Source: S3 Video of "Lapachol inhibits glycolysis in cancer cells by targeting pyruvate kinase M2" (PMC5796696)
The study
The authors test how lapachol, a natural naphthoquinone, affects energy metabolism, growth and survival of cultured human melanoma cells, alone or together with the mitochondrial drug 2,4-dinitrophenol (DNP), a protonophore.

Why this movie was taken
It is one of four live-cell movies comparing vehicle control, lapachol, DNP, and lapachol plus DNP. This one is DNP alone. MEL103 melanoma cells (NRAS mutant) on a glass-bottomed plate were treated with DNP (10 µM) overnight (about 12 h), then given 5 nM TMRM before imaging, so the clock does not start at drug addition. Red is TMRM, a dye used to evaluate mitochondrial membrane potential. Single panel, spinning-disk confocal, 37°C, 5% CO2. The printed clock (apparently h:min:s) runs from 00:00:00 to 03:58:00 over 120 frames, so about 2 min per frame; the methods state 3 min intervals for 3 h. No scale bar is visible in the frames seen.

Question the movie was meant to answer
What is the mitochondrial TMRM signal like in cells treated with DNP alone, and does it change over the recording?

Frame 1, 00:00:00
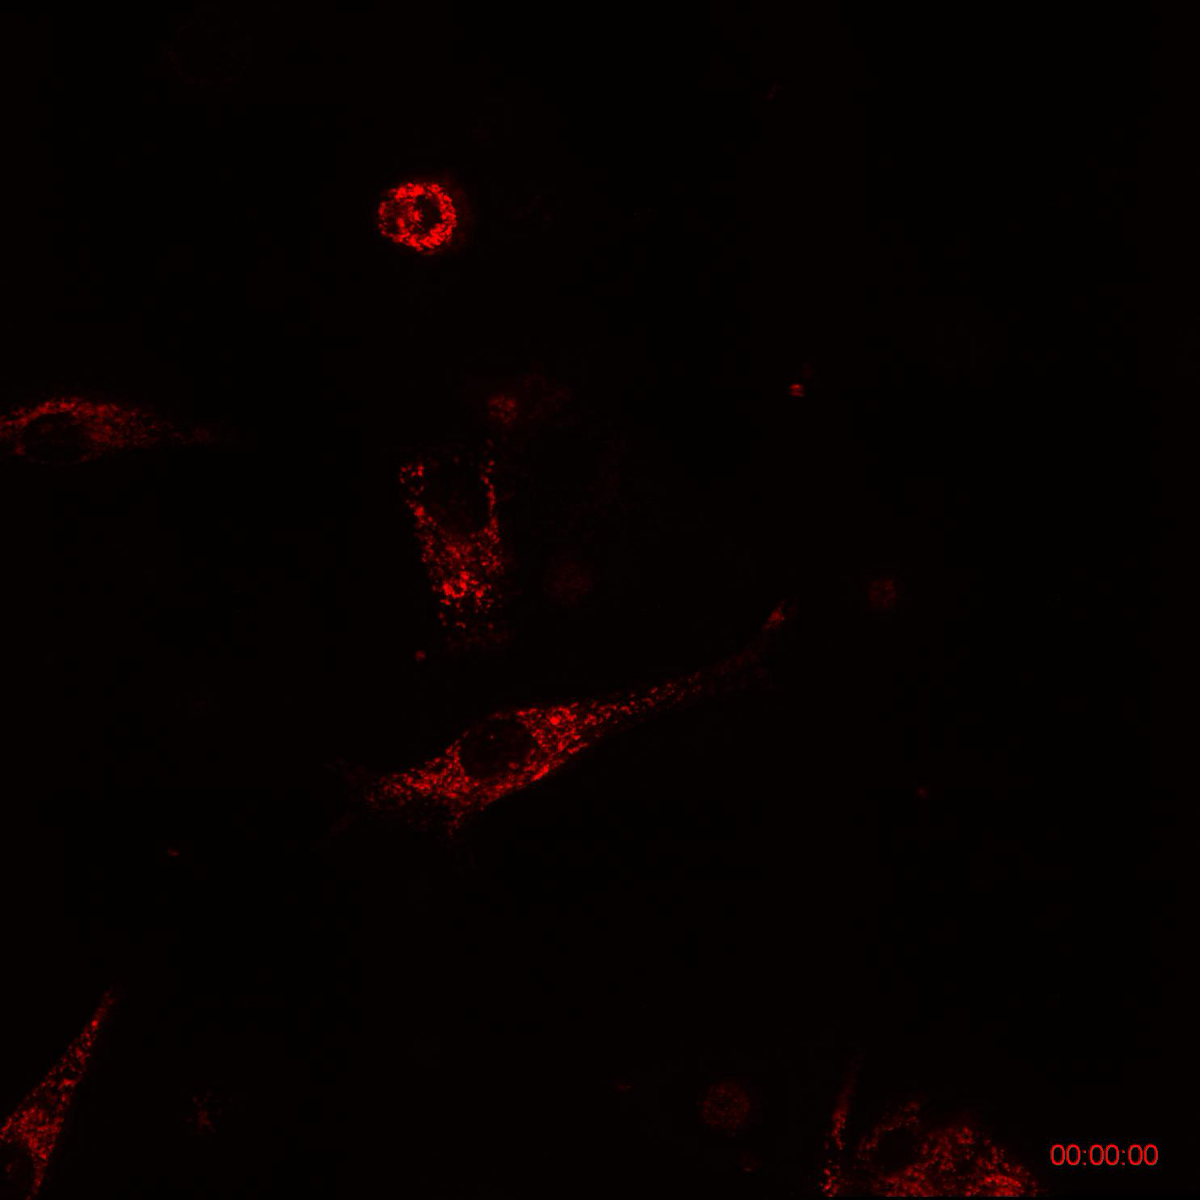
After about 12 h in 10 µM DNP, most of these melanoma cells still hold a mitochondrial membrane potential: TMRM is concentrated in discrete cytoplasmic organelles rather than spread through the cytosol. Normally the respiratory chain pumps protons out of the matrix, and the resulting voltage, negative inside, drives ATP synthase and draws in the cationic dye. DNP carries protons back across the inner membrane, bypassing ATP synthase. Cells can partly offset a mild leak by respiring faster, and ATP synthase running in reverse can add to the voltage; in isolated liver mitochondria about 30 µM DNP is needed for maximal respiration (PMC13661760), so 10 µM is probably a partial leak.

The well-labelled attached cells keep long or spread bodies, with mitochondria packed around unlabelled nuclei. In the broader cell near the centre, many mitochondria look like dots or short pieces; uncouplers can promote fragmentation, but one optical section does not establish it. Beside it, a spread cell with a clear nuclear gap holds only a faint, mostly diffuse haze, well under a fifth as bright as its neighbour. Its mitochondria may be largely depolarised, or lie out of this plane. One rounded cell is the brightest, its mitochondria crowded around an unlabelled interior. It may be entering division, loosely attached or stressed; its compact, thick shape could raise the signal without a higher potential. The faint round bodies may be dead or out-of-focus cells.

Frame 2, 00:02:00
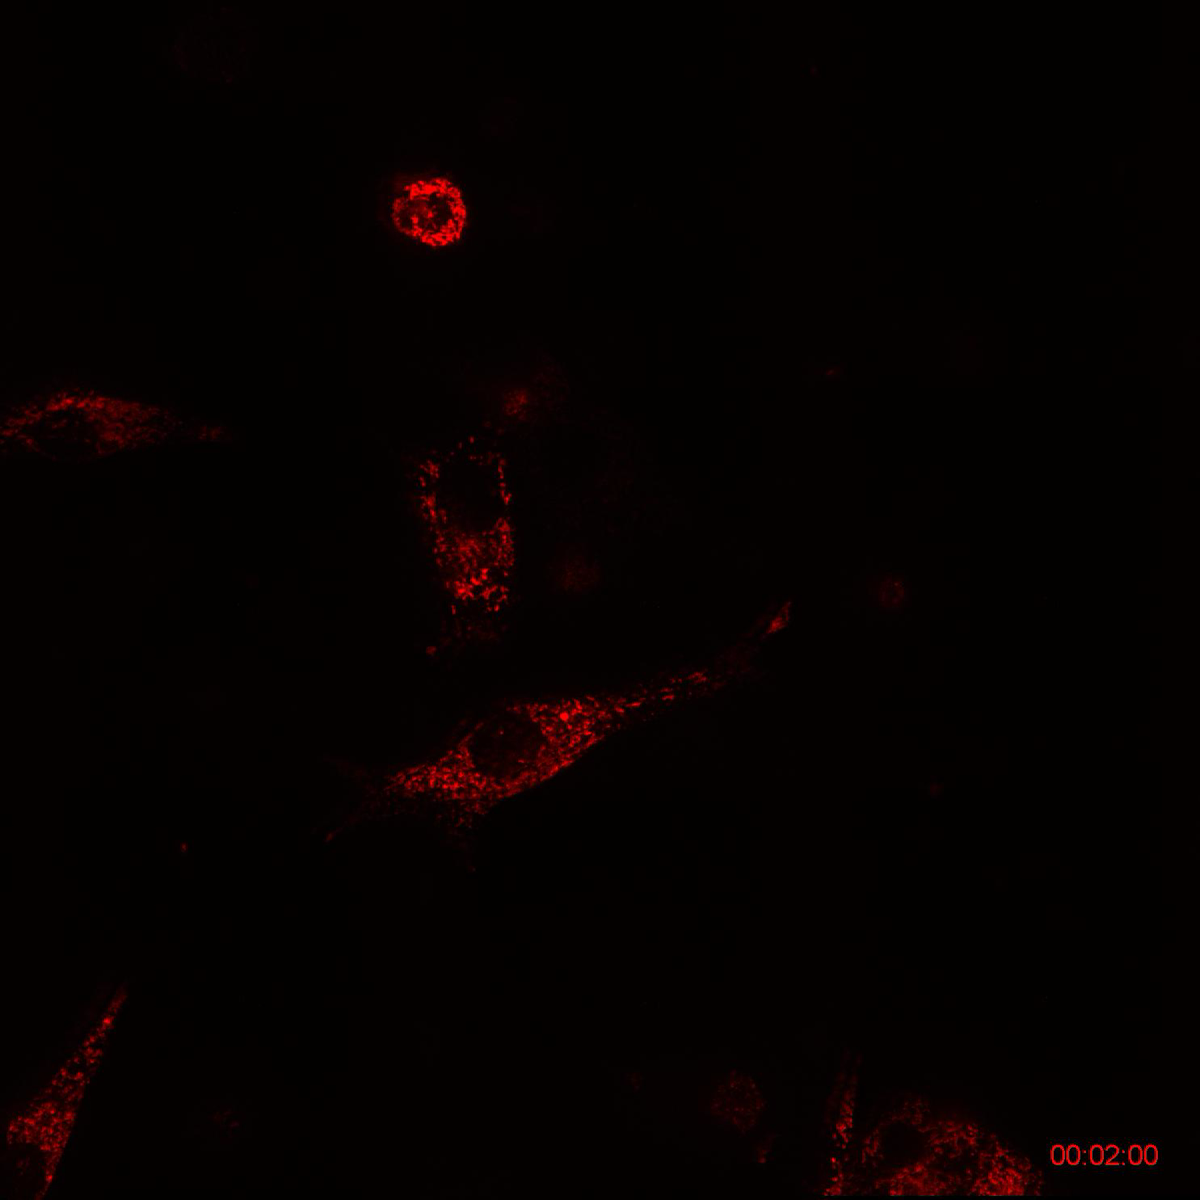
The well-labelled cells hold their mitochondrial potential over these two minutes: TMRM stays concentrated in discrete organelles in the attached cells and in the rounded one, with no cell losing its signal or spilling dye into the cytosol, and the pale cell stays pale. That fits a steady balance in which respiration keeps pace with DNP's proton leak, as expected after about 12 h of exposure, though two minutes is a weak test. All the cells shift together, so this is drift of the field rather than migration.

Within the broader cell, the mitochondria keep their overall layout around the nucleus, but individual dots differ, and a few now outline the far side of the nucleus. Some probably moved along microtubules, but a slight focus change could do the same, since the nucleus of the cell at the left edge is also less sharply outlined. The rounded cell remains round and brightest, with its mitochondrial ring intact. It has neither divided nor spread, so its state is still open.

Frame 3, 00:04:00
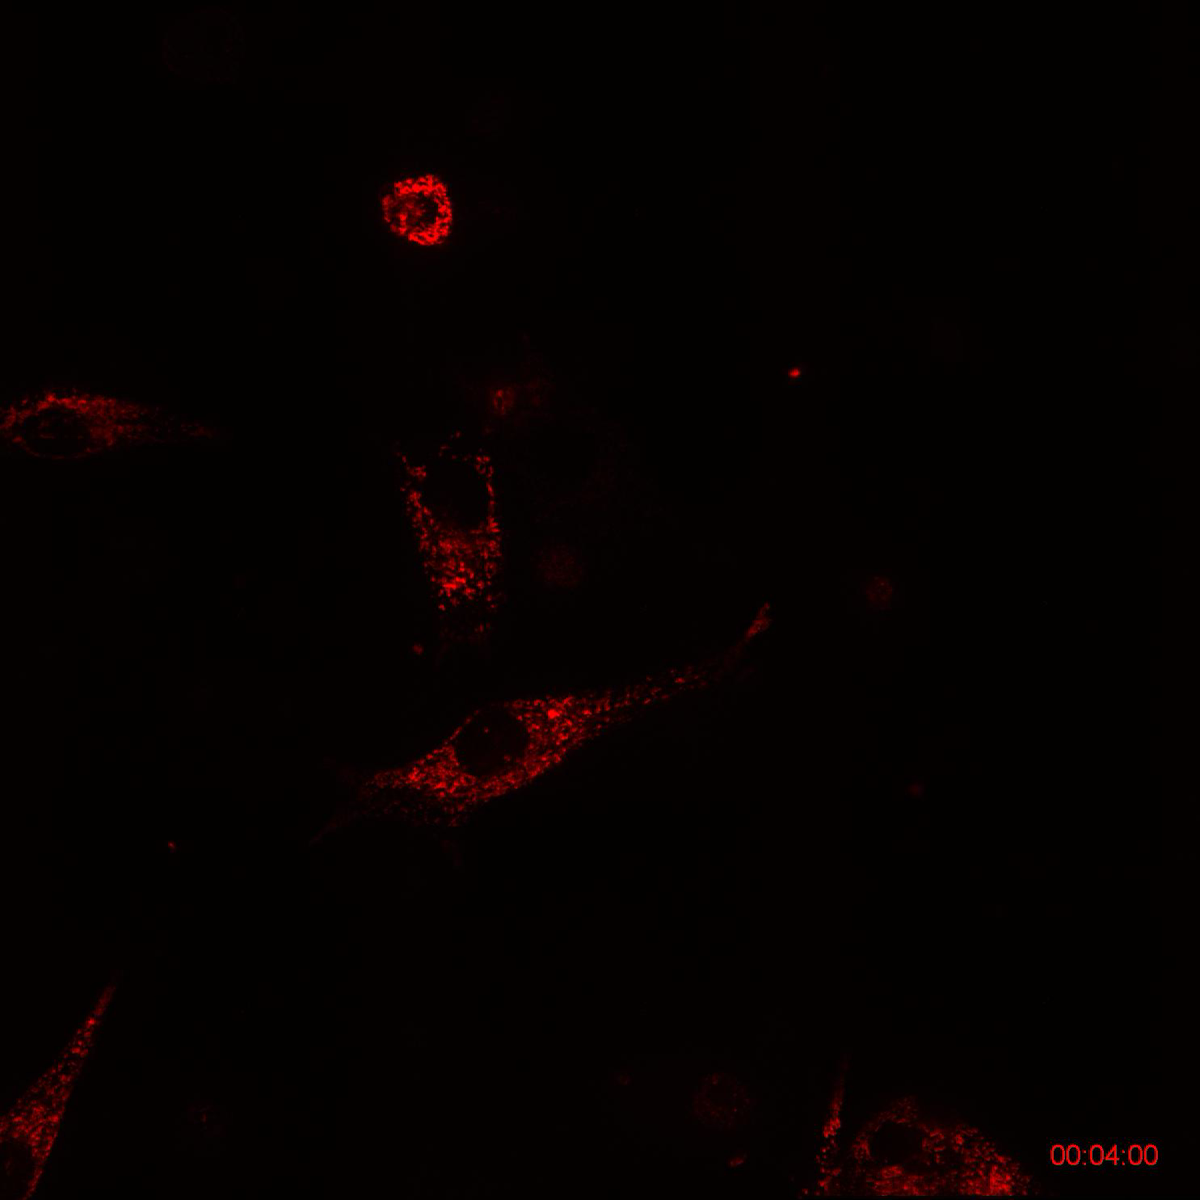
The well-labelled cells still hold their mitochondrial potential at four minutes: TMRM remains confined to discrete organelles in them, with no collapse or spread into the cytosol. That again fits respiration balancing DNP's proton leak. The shared shift of the cells continues as field drift.

The nucleus of the cell at the left edge is sharply outlined again, as is that of the large cell at the lower edge, so much of the earlier apparent rearrangement was probably a focus change. Individual mitochondria in the broader cell still differ in position around a stable nuclear gap, but two-minute sampling cannot separate their transport from focus.

The rounded cell has become slightly angular, and its mitochondrial ring is thinner on one side. This could reflect cortical movement or a different optical section; it shows neither division nor spreading. A small TMRM-bright speck outside the cells moved farther than the drift, so it is probably a loose cell fragment rather than part of an attached cell.

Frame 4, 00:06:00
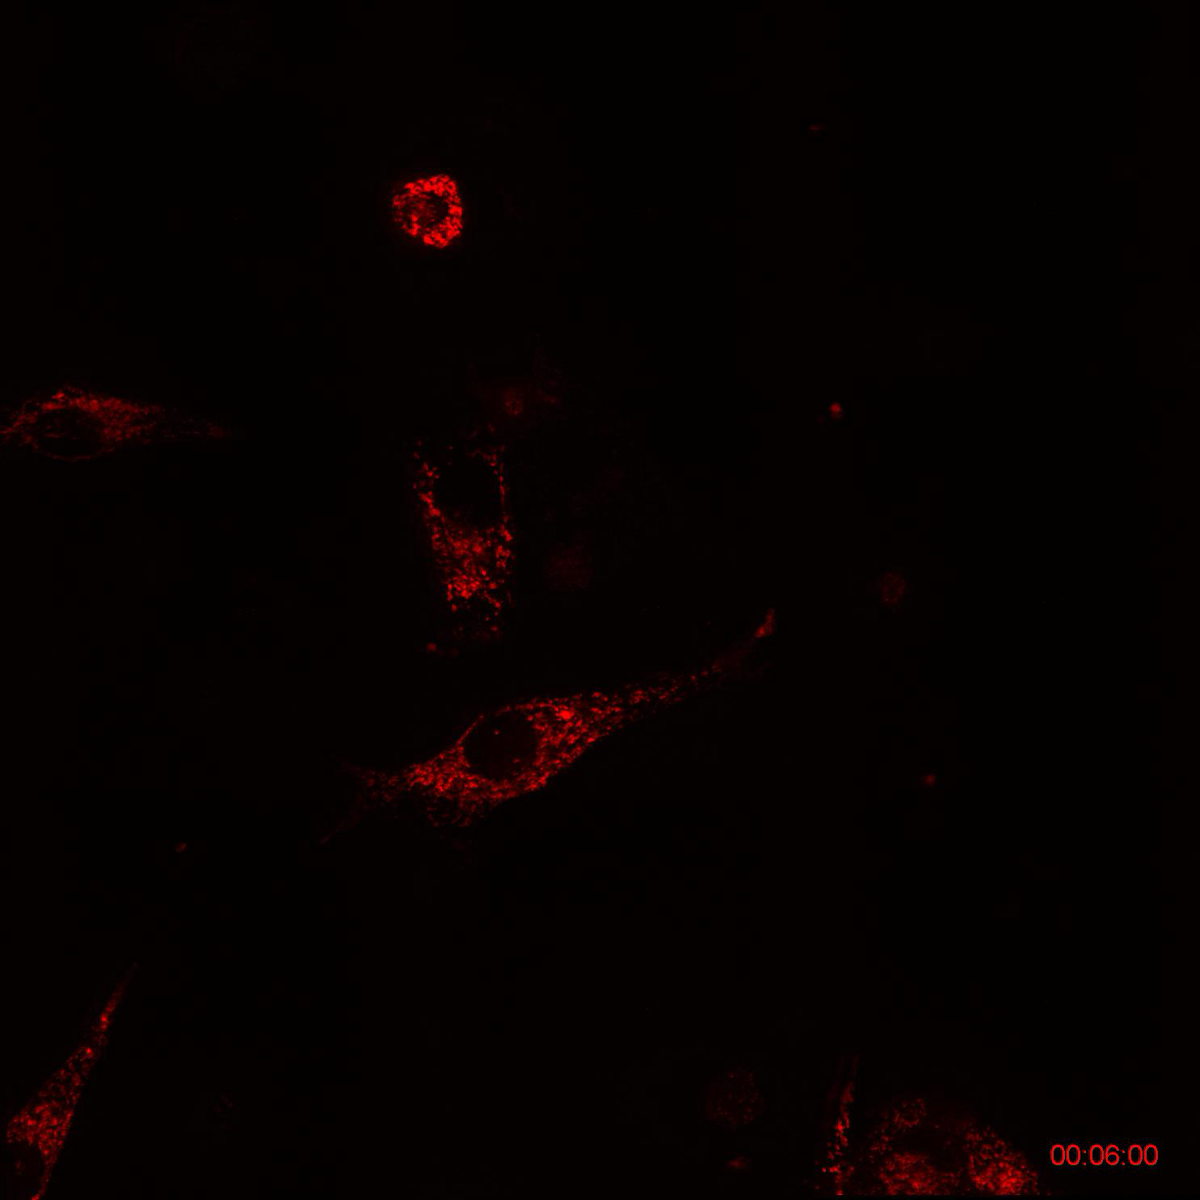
The well-labelled cells still keep their mitochondria polarised at six minutes: TMRM stays in discrete organelles, with no stepwise loss or cytosolic spread, so respiration still appears to balance DNP's proton leak there.

The rounded cell has become a little more wedge-shaped, tapering on the side where its mitochondrial ring was already thin. That thin side has persisted for two frames, so the mitochondria may really be unevenly packed around an off-centre nucleus, or around a spindle if the cell is in mitosis. It has neither pinched nor spread.

In the long spindle cell, the end of the extended process lags slightly behind the shared drift, while the process of the cell at the lower left reaches a little farther. These may be small retraction and extension movements, but both are close to what a focus change could produce: the spindle cell's nucleus is now sharper, and that of the large cell at the lower edge is less distinct.

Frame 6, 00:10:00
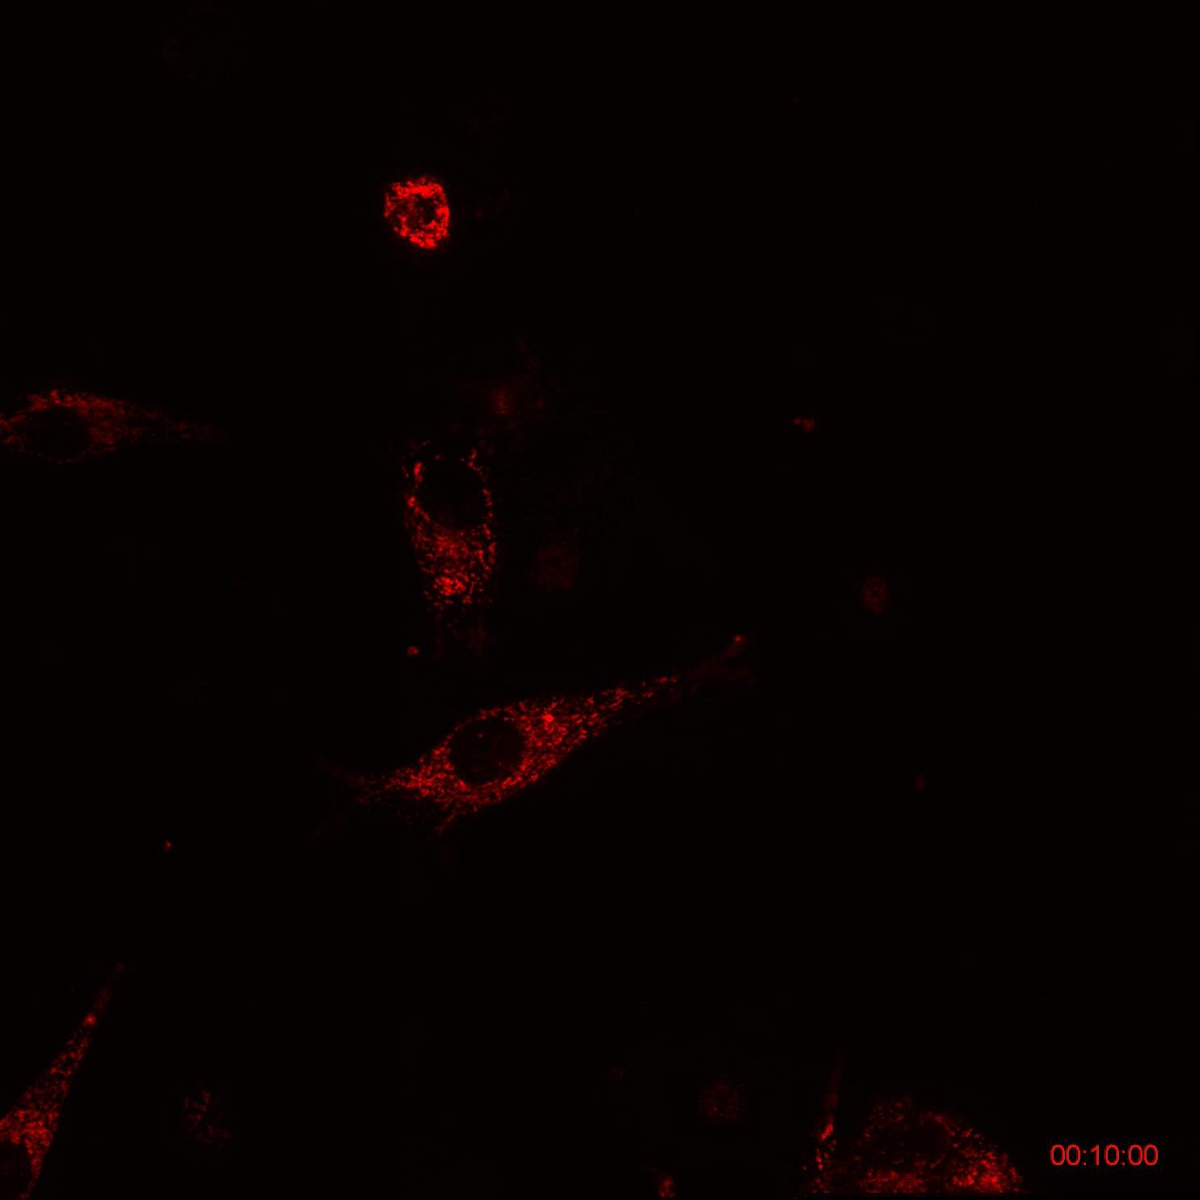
The well-labelled cells keep their mitochondria polarised through ten minutes: TMRM stays in discrete organelles, with no cytosolic spread. Small brightness differences are within what focus could cause, so respiration still appears to keep up with DNP's proton leak in these cells.

The rounded cell's mitochondria now form a fuller ring, including on the side that was thin, around a smaller dark interior. The thin side therefore looks transient, which weakens my suggestion of lasting uneven packing; the organelles shifted or the optical section changed. The cell has not divided or spread.

In the long spindle cell, the TMRM-bright spot at the end of the extended process moves back toward the body in two successive steps beyond the shared drift, while the end of the process looks broader and fainter. The tip is probably remodelling or retracting slightly, or a mitochondrion is being carried inward; the unlabelled cell membrane leaves this open. In the broader cell, mitochondria outline the nucleus more completely, but its far end is fainter, as a focus change could also produce.

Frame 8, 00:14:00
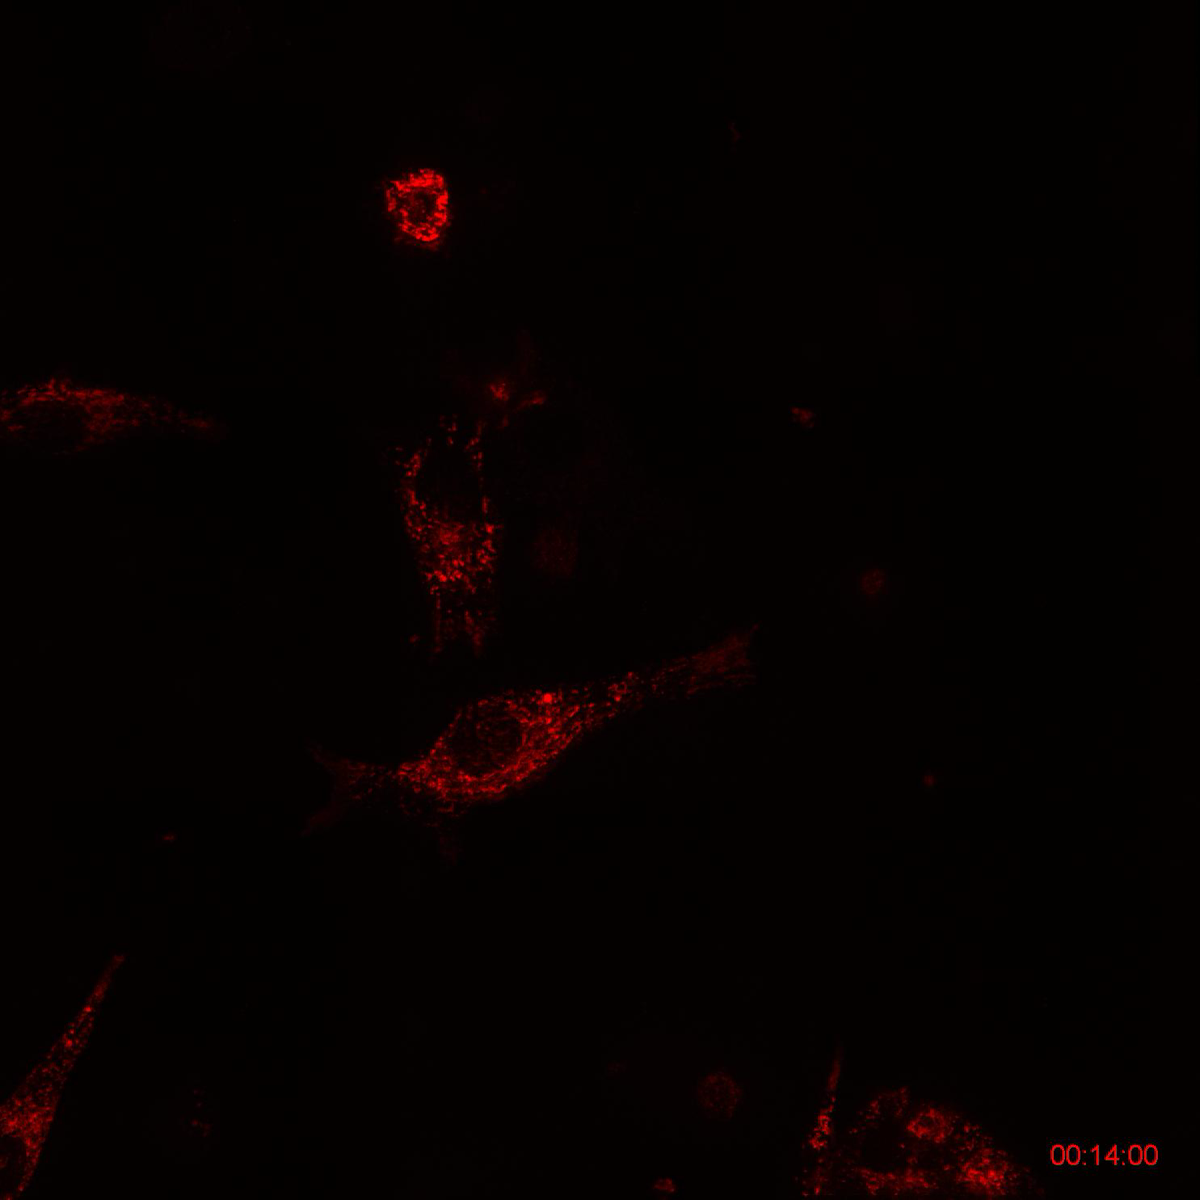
The mitochondria stay polarised through 14 minutes in the well-labelled cells, which still concentrate TMRM in discrete organelles with no stepwise loss, so respiration still appears to match DNP's proton leak there.

The spindle cell now shows faint, fan-shaped ends on both processes, and TMRM-labelled threads cross its nuclear area. The broader cell shows more of its trailing processes, while its nuclear outline is less complete. Because several cells change together, the optical section has probably moved nearer the glass, showing thin, spread regions and mitochondria beneath the nucleus, rather than the cells having suddenly extended. The pale cell beside the broader one still shows only a weak haze around its nuclear gap in this lower section, so its weak signal is not simply a plane set too high. The faint streaks in the fans run along the processes, as expected if mitochondria align with microtubules there.

The spindle cell's tip still reaches outward although its bright spot has gone, which argues against the retraction I suggested; the spot more likely moved or left focus. The rounded cell keeps its bright ring around a dark interior, now larger again, and has neither divided nor spread.

